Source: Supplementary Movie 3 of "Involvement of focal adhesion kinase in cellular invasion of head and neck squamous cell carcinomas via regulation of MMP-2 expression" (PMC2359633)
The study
The authors interfere with FAK in two human carcinoma cell lines, SCC40 and SCC38, either by stably expressing FRNK, a non-kinase fragment of FAK used as a dominant negative, or by transfecting siRNA against FAK. They then test growth, attachment, movement and invasion.

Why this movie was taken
It belongs to the random motility assay, in which cells are plated sparsely on fibronectin, collagen or matrigel with serum and filmed by time-lapse. It is a single greyscale transmitted-light field with no fluorescent marker. The file has no descriptive caption or label. From the file order it is probably from the siRNA pair (control or FAK siRNA), but which of the two, which cell line and which substrate are not stated. The methods give a x20 objective and one image every 15 min for 12 h; the file's frame count does not clearly match this. No clock or scale bar is visible.

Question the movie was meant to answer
How do individual cells move and what shapes do they take over time under this treatment?

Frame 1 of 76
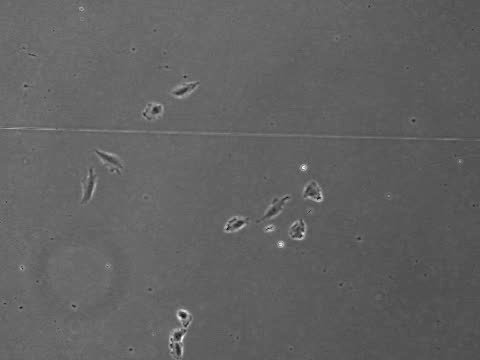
These squamous carcinoma cells are attached to a matrix-coated surface at low density, so each must move mostly on its own traction. A crawling cell pushes out a lamellipodium by actin polymerisation and anchors it through integrins. Actomyosin then pulls the body forward while the rear adhesions let go. From other work, FAK sits at these integrin adhesions and, with Src, promotes their turnover and signals to Rac and Rho. Cells lacking FAK often keep too many stable adhesions and tend to move and polarise poorly. The movie tests how cells move and change shape, but it is not stated whether these received control or FAK siRNA, so I will not assume either.

At the start, most of the roughly eleven cells have already adhered and spread to some degree. Several are spindle-shaped with tapered ends, including the two neighbours on the left and one in the central group, so they have a long axis, though a still image cannot say which end leads. Others are compact and oval or triangular, with bright phase halos suggesting thicker, less spread bodies. Three cells lie in a chain near the bottom, touching or nearly so; they may be recent daughters or chance neighbours. Small, very bright round bodies near the central group are probably dead cells or fragments.

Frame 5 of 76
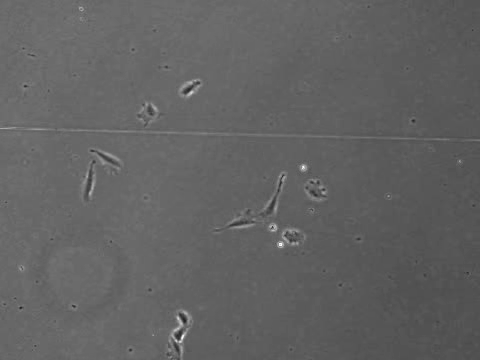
The cells are remodelling their adhesions and cortex more than they are travelling: shapes change strongly while most bodies shift by less than a cell length. In the central pair, the formerly oval cell stretches into a thin spindle at both ends, and its inner end meets its neighbour. That neighbour swings its long axis and draws out a narrow process away from the contact. Protrusion on anchored ends probably does this, perhaps biased away from the contact, though a slow-releasing tail would look similar.

The two compact cells beside them lose their bright halos and become rounder and ruffled-edged, so they are probably flattening without choosing a front. Of the upper two cells, the spindle pulls in its taper and thickens, while the other puts out several short projections, suggesting competing protrusions. The left-hand neighbours stay elongated. Some images are repeats, so these changes took only two real steps, about 30 min at the stated interval. None of this identifies the siRNA.

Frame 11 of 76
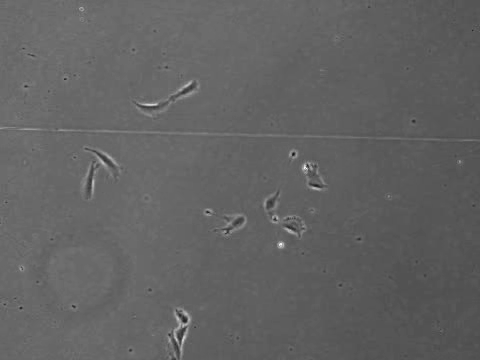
The central pair now pulls apart, and their outer tips move while their bodies stay put. The upper cell's tip creeps on, away from the contact, and its process thins to a thread until only a small isolated knob remains. That argues against a trailing tail: the front kept gripping and advancing without enough contraction or rear release to bring the body along. The knob is probably a torn-off fragment, unless the link is now too thin to see. Its partner extends two processes outward, one knob-tipped. In the last of four real steps, over about an hour, their contact parts and both bodies shorten and thicken, as if tension were released.

The upper two cells do the reverse, reaching toward each other and staying joined end to end. The lower compact cell now ruffles along one broad, fan-like edge and shifts slightly that way, so it has apparently chosen a front. Beside the knob, the irregular cell pushes its ruffled margin up to a stationary bright particle and touches it. The left-hand neighbours barely move.

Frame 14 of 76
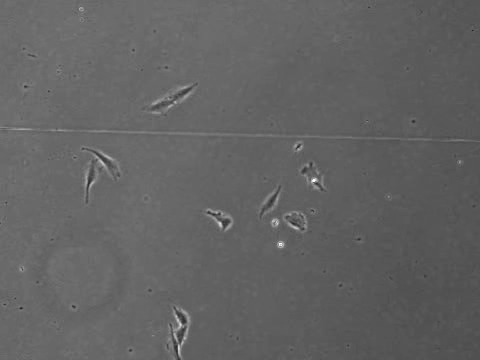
The cells are now turning protrusion into some displacement. The central cell with two processes lets one win: the knob-tipped process thickens while its tip holds still, its rival withdraws, and the body moves toward the held tip. A firm adhesion there, with actomyosin contraction and rear release, probably explains this. In the lower left-hand neighbour, the body mass also shifts toward its partner, leaving a drawn-out tail.

The severed-looking knob keeps moving away from its parent, which instead extends a new opposite end and becomes a bipolar spindle. The knob may be a crawling fragment, since cytoplasm without a nucleus can migrate in other cells, but passive drift remains possible.

The upper two cells slide from end-to-end contact into overlapping alignment, as the outer tip of one draws in. The fan-like cell ruffles but advances little, so my "chosen a front" was too strong. Beside it, a bright particle passes from the ruffled edge across the irregular cell, perhaps carried by rearward actin flow.

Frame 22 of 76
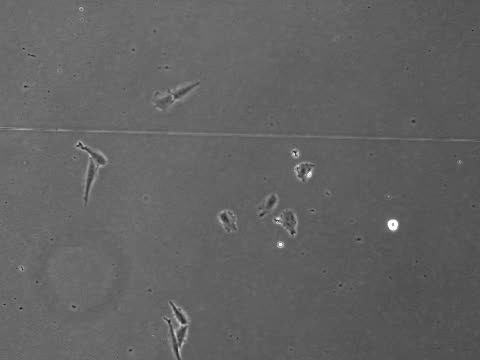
The cells keep choosing axes and then abandoning them, so protrusion remains lively but rarely becomes sustained travel. The central cell whose knob-tipped process seemed to win collapses that process, re-elongates, sprouts paired ends, then becomes a ruffled oval near its starting place, so that earlier "win" was transient. The fan-like cell stretches into a multi-ended arc, then shortens while keeping a process against a bright body, probably debris it has gripped.

The upper left-hand neighbour does better: its far end draws in while the opposite tip holds and edges forward, shifting the body. Contraction and rear release there probably match front adhesion.

In the last step, one of the upper two cells pulls in its outer taper and broadens into a ruffled fan, yet keeps its contact. The irregular cell rounds up and carries its bright particle along, so the particle is attached, while the severed knob stalls and slips back, weakening the crawling-fragment idea. The new bright sphere has come from the medium and may be a rounded cell; nothing yet shows that it has attached.

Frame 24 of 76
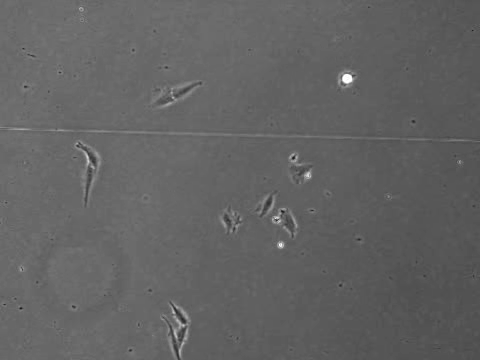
The cells again rebuild their edges within a single real step, and the gain is in spreading and alignment more than distance. The irregular cell that had rounded up loses its halo and flattens into a broad, thin sheet with its particle still attached, so that rounding was a reversible contraction rather than detachment or death. The ruffled oval cell breaks its margin into several short projections, probably because protrusive sites compete with no dominant front. Its neighbour tapers at both ends, while the cell gripping the bright body narrows.

The upper pair's fan collapses just as quickly, leaving faint projections beside a slim spindle; a poorly anchored lamella would do this. The left-hand pair also straightens: the upper cell's bulging body swings into line with its partner while its far tip holds, probably under tension between tip and contact.

The bright sphere has left its earlier site, so it had not gripped there; the one now farther up may be the same loose cell or another.

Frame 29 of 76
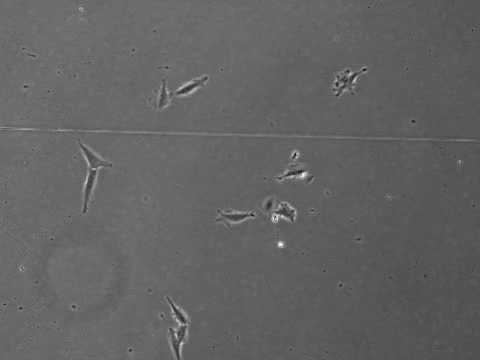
A newly arrived cell turns from loose to adherent. The bright sphere at upper right first puts out two opposite processes while its body stays round, then in the last real step flattens into a ragged, many-lobed form. Integrin anchorage and actin-driven spreading probably do this, so whatever the treatment, this cell can still spread.

The particle-carrying cell gives up its broad sheet and pushes a thick process toward the central cells. It draws out into a straight spindle and then shortens again, all while its particle stays near the opposite end; it has gained an axis but hardly travelled. The many-ended oval cell resolves its competing edges into one axis, with a thin tail and a broad end toward its neighbours. It then shortens from the tail, but the ends swap shape, so the polarity is again unstable. The cell gripping the bright body rounds and ruffles.

In the left-hand pair, the upper cell's bulge becomes a third anchored point. One cell in the bottom chain snaps back its long upper process, leaving a small remnant, consistent with incomplete adhesion release. In the upper pair, one cell swings upright and keeps only a narrow contact.

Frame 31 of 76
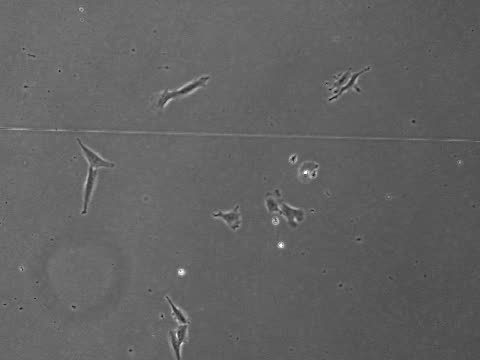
In this one real step the cells again change polarity faster than they travel. The newly attached cell draws its ragged spread into a long bipolar spindle, leaving a fringe on one side, so it has probably put its strongest adhesions and contractile tension along one axis.

The particle-carrying cell does the opposite. It loses its tapered end and shifts toward the particle side as a thin, nearly round disc, consistent with rear release followed by spreading without a front. Its faint outline could also mean damage, so whether it repolarises matters.

The bipolar central cell pulls in its inner process and fans out there, while its forked outer end narrows to one tip that stays put: another swap of ends. Its ruffled neighbour flattens, joins the adjacent oval cell and parts from the bright body, so that grip was temporary. The upper pair is again joined end to end. The left-hand pair and bottom chain barely change, although a loose, round, probably unattached cell has arrived near the chain.

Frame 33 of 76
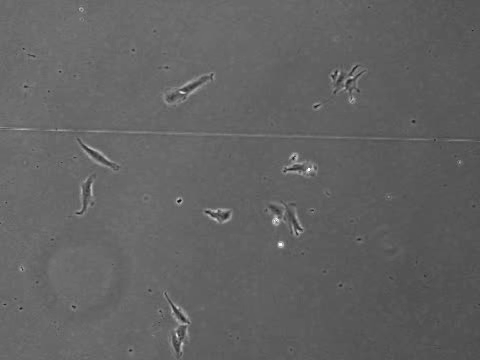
The left-hand pair breaks its contact. The upper cell withdraws the branch joining it to its partner and straightens into a spindle between its other two anchored ends. The lower cell first shortens from the contact, then ruffles and bends its far tail, so tension released at the junction is probably being redistributed.

The particle-carrying cell repolarises from a disc through a bent, two-lobed form to a taper with a broad, ruffled particle-bearing end, which argues against damage. The central cell collapses its inner fan and moves outward by under half a cell length, narrow tip first.

Its neighbour throws out a long process, then drops it and elongates along another axis. The newly attached cell loses its spindle for several arms; one tip creeps away on a thin thread, again outrunning its body. Its persistent side fringe could be a second overlapping cell. The upper pair overlaps again as the lower cell draws in its outer end. The loose cell near the chain has gone, so it was unattached.

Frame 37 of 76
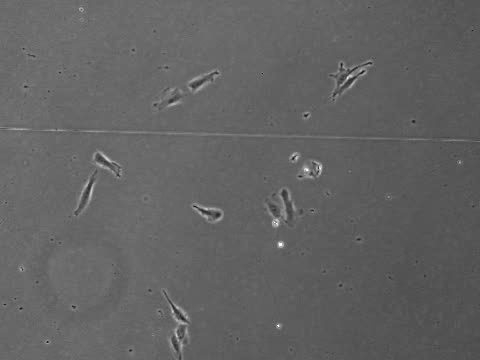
The cells are again letting go of contacts, but the central cell now holds one direction. Its narrow tip creeps outward while its blunt rear follows, shifting it by somewhat under half a cell length along the heading it took earlier. Protrusion, contraction and rear release are therefore coupled here, so my repeated "ends swap" picture does not fit this stretch.

The particle-carrying cell pulls its taper back into a disc and regains only a small projection, repeating its earlier cycle with little net travel. Its neighbour withdraws its forked end and extends the opposite one. The upper pair separates in the last step as one cell shortens from the junction, probably under contractile tension. In the left-hand pair, the upper cell draws in its outer tip while its partner straightens back toward it.

At upper right, the ragged mass resolves into two side-by-side cells, supporting the second-cell reading; whether they are daughters is unknown, as no division was seen. The knob drifts farther as its thread fades, probably becoming another stranded fragment.

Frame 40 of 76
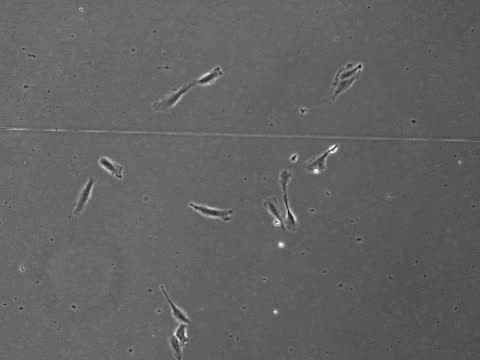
The cells switch from holding a direction to stretching between anchored ends. The central cell's run stalls: its narrow tip edges only slightly outward, while the blunt end that had been following re-extends the opposite way with two short prongs. So the coupled advance I described was brief. Its neighbour pushes its upper end out while the lower end stays pinned, then thins at the waist into a dumbbell. Both ends probably grip firmly, so contraction strains the middle instead of moving the body.

The particle-carrying cell fans out from its disc, with a forked far side, then remodels into a taper with a thick, bright tip reaching past its old margin. Its particle stays on the flank, so this front is newly built.

The upper pair first draws farther apart, then one cell reaches across and rejoins the other, so release was reversible. The left-hand pair instead separates further as both cells shorten. At upper right, the arms withdraw and the two cells become compact and closely apposed. The bottom chain barely changes.

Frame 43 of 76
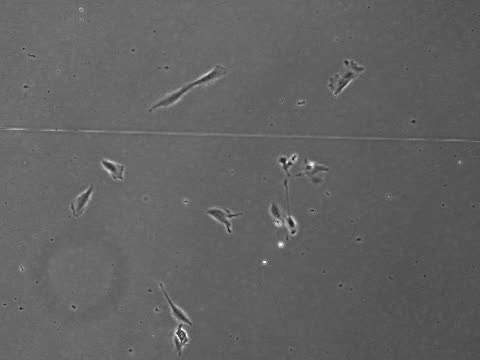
The dumbbell cell's tug-of-war is resolving at its lower end. Most of its body collects there as a compact, bright-edged mass, while the waist thins to a beaded thread and the far end is left as a small knob. This supports my reading that both ends were gripping: contraction probably gathers the body without freeing the distant adhesion. The stretched end still remodels, first budding a side branch that then reaches the margin of the particle-carrying cell, and forking beside the small bright body. That bright body is the knob severed from a central cell early on; it has long stayed fixed and haloed, so it is probably a dead remnant.

The particle-carrying cell first keeps its long front, then loses it and flattens into a thin, ragged form with several projections, another front abandoned.

The central cell reverses. It briefly lengthens at both ends, then draws in its former leading tip, shifts back inward and extends two competing prongs. The upper pair lengthens while staying joined, whereas the two lowest chain cells draw into a compact, overlapping mass. At upper right, the cells spread ragged margins again.

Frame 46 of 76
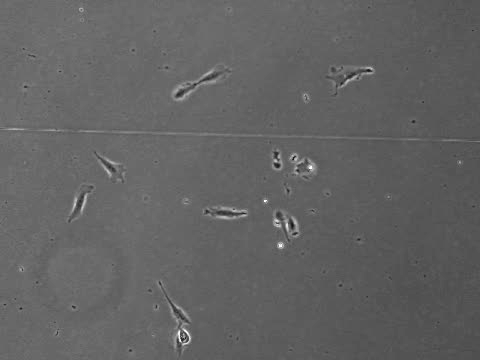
The dumbbell cell appears to tear rather than release its far end. In the first of two real steps its thread vanishes, leaving the body compact below, a small remnant midway and the pinned end stranded. Contraction probably outlasted the thread's strength while the distant adhesion held. The stranded end still changes, bunching and then drawing into two lobes, so it may keep some active cortex, although passive recoil is possible. A link too thin to see cannot be excluded.

The central cell resolves its competition by withdrawing one prong, then stretches into a straight spindle; its outer end forks, so no front is settled. The particle-carrying cell fans out, then contracts into a ruffled disc again.

In the upper pair, one cell pulls in its outer taper and thickens toward a junction that holds, consistent with rear release. The left-hand lower cell swaps its broad end toward its partner, whose outer tip extends. In the bottom chain, one cell rounds up; whether this is contraction or early mitosis is unclear.

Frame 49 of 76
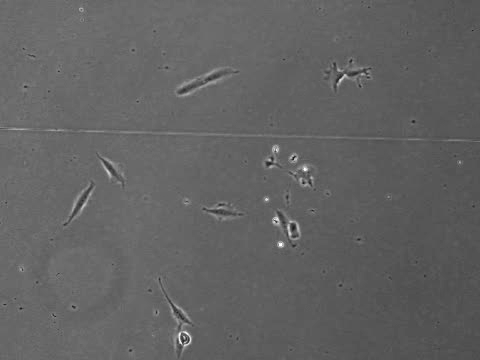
The stranded end of the torn cell keeps remodelling rather than simply recoiling. Over two real steps its two lobes become a ragged clump, then a small body with thin arms, one pointing toward the particle-carrying cell. New arms suggest that it retains working actin and adhesions, so passive recoil is now less likely. The new small bright body beside it could be a piece it shed or passing debris. The midway remnant slides toward its parent body, perhaps on a thread too thin to see, and that body itself stays compact and bright-rimmed, probably contracted, while the cell alongside lengthens.

The particle-carrying cell spreads into a thin disc with a beaded rim, then draws in to several projections, again with no lasting front. The central cell loses its forked end and ruffles along its flank instead, hardly travelling.

The upper pair's waist fills in as the cells align into one smooth rod, probably by overlapping. The left-hand cells narrow into spindles. At upper right, the cells sprout many short arms around a thin bridge, and the knob once stranded near them has gone, so it had let go. The rounded chain cell stays round without dividing, so mitosis remains unresolved.

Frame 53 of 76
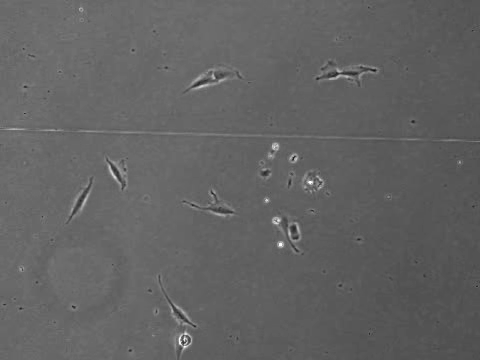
The stranded end of the torn cell now seems to be failing: over two real steps it loses its arms, strings out and becomes a small compact clump, leaving a piece beside the bright body. My working-actin reading therefore holds only briefly; without a cell body it probably cannot keep up its cortex and adhesions. The midway remnant reverses in the last step and jumps about half a cell length away from its parent, to lie beside the particle-carrying cell, while nearby debris stays put. It may be crawling, or recoiling on an unseen thread.

The particle-carrying cell pulls its projections into a round, ruffled disc, with the particle now near its centre, again without a front. The central cell turns its flank ruffle into a knobbed branch, sends a thin process outward to a small particle, then draws in its opposite end, so its body follows only slightly.

The upper rod resolves into two tapered cells, supporting overlap, and the pair as a whole keeps moving the way it has been heading, by about a quarter of a cell length. At upper right, the many arms reduce to one shared long axis, probably under tension across the bridge. The rounded chain cell still has not divided.

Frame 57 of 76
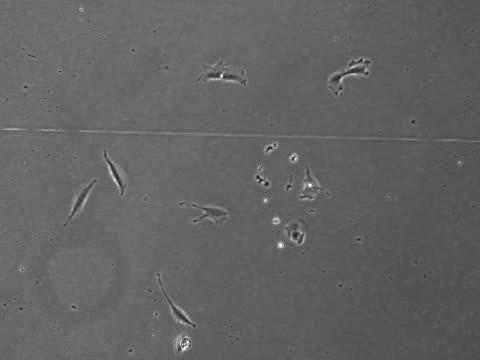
The cells pull in long extensions and then build new ends, most with little travel. The upper pair is the exception: one cell withdraws its outer taper in the middle of three real steps, the body gathers against a junction that holds, and the pair's centre advances by about a third of a cell length along its existing course. Rear release therefore does feed displacement here, although both cells then ruffle along one shared flank.

The upper-right cells part into two star-shaped bodies, then rejoin and fan out at opposite ends of a thin bridge, so their contact is readily remade. The central cell sheds or loses its knobbed branch, briefly stretches inward, then drops that end for two outward prongs. The particle-carrying cell breaks its disc into a three-cornered shape, repolarising once more.

The stranded end of the torn cell breaks into bead-like pieces, supporting its failure, while the midway remnant changes shape without advancing, weakening the crawling idea. Below it, the long cell retracts its process and forms a compact, overlapping mass with its neighbour. The rounded chain cell becomes irregular, still undivided, making mitosis less likely.

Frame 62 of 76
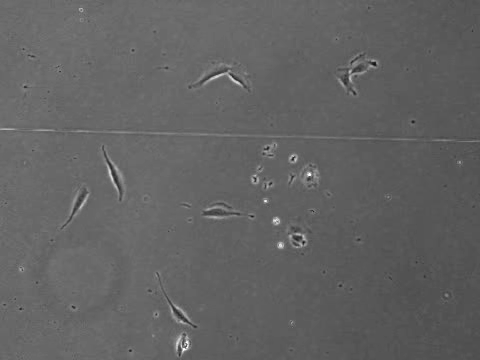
The central cell reverses its polarity again. It first keeps both outward prongs while budding a branch on the inner side, then draws the prongs in and stretches a thin, knob-tipped process inward, with a ruffle along its flank. The body barely shifts. A new speck stays just beyond where the shorter prong had ended, so contraction may have outpaced adhesion release there; the speck at the longer prong's tip is probably the particle it had touched earlier. The particle-carrying cell does much the same: it drops its three corners, letting go of a speck that one of them had reached, narrows, briefly tapers, and returns to a ruffled disc.

The upper pair stops advancing and bends into a chevron as the outer ends extend around a holding junction. A thin sheet persists along the convex flank of both cells, so the bodies bow toward their shared protruding edge while the outer tips probably hold. The left-hand lower cell withdraws its end nearest its partner while its far tip edges outward, so it shifts slightly away.

The stranded pieces fragment further, consistent with failure. The rounded chain cell elongates without dividing, so its rounding was probably contraction rather than mitosis.

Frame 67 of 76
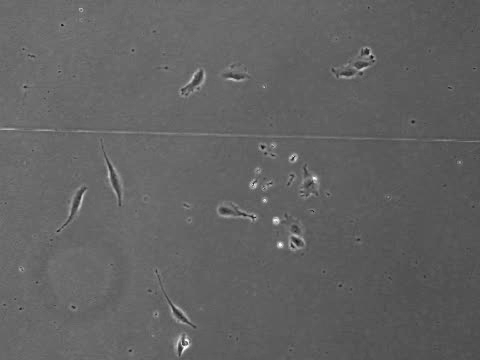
The upper pair finally lets go of the junction that held through the chevron stage. Their contact first thins to a narrow bridge, then breaks in the last of three real steps. The outer-left cell pulls in its former contact end while its opposite end advances and ruffles, so the body shifts by roughly half a cell length, reversing the course the pair had followed. Its partner mainly shortens but keeps its thin flank sheet. A bright speck lies farther out than its outer tip had reached, so it is more likely passing debris than a piece left behind.

The central cell's knob first looks cut off, then is joined again by a process with a forked tip, while the opposite end withdraws and the body moves toward that tip. This is coupled displacement. It also means some apparent tears could be threads too thin to see, so my earlier tearing of the dumbbell cell is less certain.

The particle-carrying cell alternates from disc to pronged form, back to disc, then to a taper. Below it, a briefly extended process collapses, leaving two stacked bodies. The upper-right arms also draw in, while the bottom chain barely changes.

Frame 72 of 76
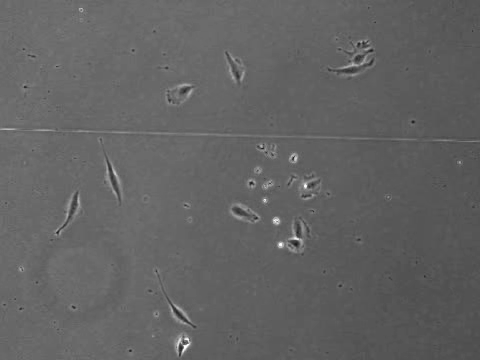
Two cells now convert polarity into real displacement. The central cell keeps its forked tip nearly still while the rear advances and the process shortens and thickens, leaving a compact oval drawn up to the tip. Contraction against a firm front adhesion with rear release probably does this. The rear gains about a third of the cell's length over three real steps, about 45 min, so this coupled movement is continuing rather than flickering.

The outer-left cell of the upper pair spreads a broad, ruffled front away from its former partner and narrows behind into a short tail, moving farther off. The partner instead swings its long axis steeply, through a triangular stage, with little travel.

The particle-carrying cell drops its taper, spreads into a ruffled disc, then splits its margin into opposing sheets. Its particle crosses toward the opposite flank, consistent with cortical flow or the body shifting beneath it. At upper right, one cell smooths into a crescent while its neighbour sprouts arms, still in contact. The left-hand lower cell withdraws its upper end slightly; the bottom chain barely changes.

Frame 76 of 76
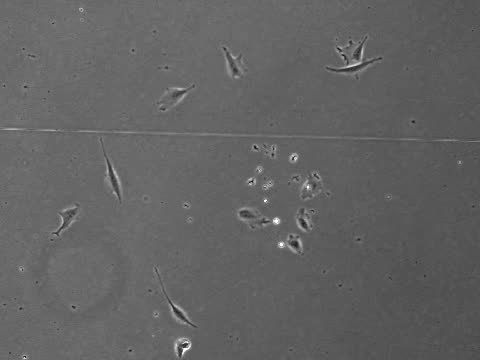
The cells end as they have behaved throughout, with active edges and only brief runs. Over two real steps, the central cell continues inward: its rear advances slightly while a thin process grows from the forked tip to the bright body. The outer-left cell of the former upper pair first blunts its tail, then thins into a spindle with a slightly extended front and a tail tip back near its old position. It has probably regripped there, slowing its run. Its partner draws in its lower end and shifts slightly away.

The two stacked cells separate as the upper one becomes compact, probably by contraction. The left-hand lower cell withdraws its upper end into a broad, branched edge while its far tip holds. The particle-carrying cell merges its opposing sheets, then becomes ragged. At upper right, one cell sends up a long process without losing contact.

Protrusion and contraction clearly work; what is usually missing is stable polarity with coordinated release. Slow adhesion turnover, as in FAK-deficient cells (PMC3430618), could produce this, yet FAK-depleted fibroblasts become elongated and bipolar (PMC7463699), unlike the many ruffled discs here. Without a labelled control this movie cannot identify the treatment.

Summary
These carcinoma cells crawl by pushing out actin-rich edges, gripping the matrix and contracting; displacement requires the rear to release in time. The 76 frames hold 47 different images, so at the stated 15-min interval the film covers about 11.5 h. From the start, cells built and dropped fronts faster than they travelled (frames 1–24, 0–3.5 h). A cell from the medium attached and spread by frame 29 (about 4 h), and later resolved into two apposed cells; it may have been a doublet or have divided while rounded. The central cell ran briefly outward (to frame 37, 5.5 h), stalled, then moved back inward (frames 62–76, 9.5–11.5 h), ending near where it began. A dumbbell-shaped cell seemed to tear between two gripping ends by frame 46 (about 7 h), and the stranded end fragmented. The upper pair moved one way by about 1.5 cell lengths (frames 22–57, 3.25–8.75 h), then parted by frame 67 (about 10 h). I saw no division directly.

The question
The movie answers it partly. It clearly shows shapes and movement: cells switch among spindles, ruffled discs, multi-pronged forms and long threads (frames 24, 40, 53). Most end within about one cell length of their starting place (frames 1 and 76); the left-hand lower cell edges away from its partner by about that much, and one cell of the upper pair ends about 1.5 lengths away. Coordinated runs of single cells are short (frames 33–37 and 62–76). Protrusion and contraction therefore work, while lasting polarity and rear release look unreliable. It cannot show what the treatment did, because treatment, cell line and substrate are unstated and some threads may be too thin to see. Supplementary Movie 4, equally unlabelled, shows calmer cells, mostly long spindles: outlines in successive images overlap by about 88% there and 74% here. Which of them is a control is unknown. FAK loss slows adhesion turnover (PMC3430618), but it made Rat2 fibroblasts elongated and bipolar (PMC7463699), so reduced FAK is not the obvious reading of this film.

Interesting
1. Three advancing or pinned tips became stranded. The first knob soon stopped and stayed as a fixed remnant (frames 11–76), one at upper right loosened and vanished (frames 33–48), and the dumbbell's end sprouted arms before breaking up (frames 46–57). Fragments may briefly keep working actin without a nucleus; enucleated cells can polarise and migrate (PMC7500557). Confidence is moderate, since an invisible thread could have persisted. Membrane, nuclear and actin labels would test this; paxillin imaging and myosin inhibition would show whether firm adhesion plus contraction causes tearing.

2. The particle-carrying cell cycled between disc and taper yet finished almost where it began (frames 31–76). Repeated, unstable polarisation could reflect a Rac/Rho oscillation. The cycling is clear, but its cause is a guess. Rac and RhoA biosensors, with tracking in matched siRNA cells, would test it.

3. The upper pair kept one direction for hours while mostly joined, although it parted briefly (frames 37–39) and rejoined; after the final split one cell turned back. Contact may stabilise direction that single cells lack. Confidence is low, with only one such pair. Tracking many pairs and singles, with cadherin blocking, would test it.

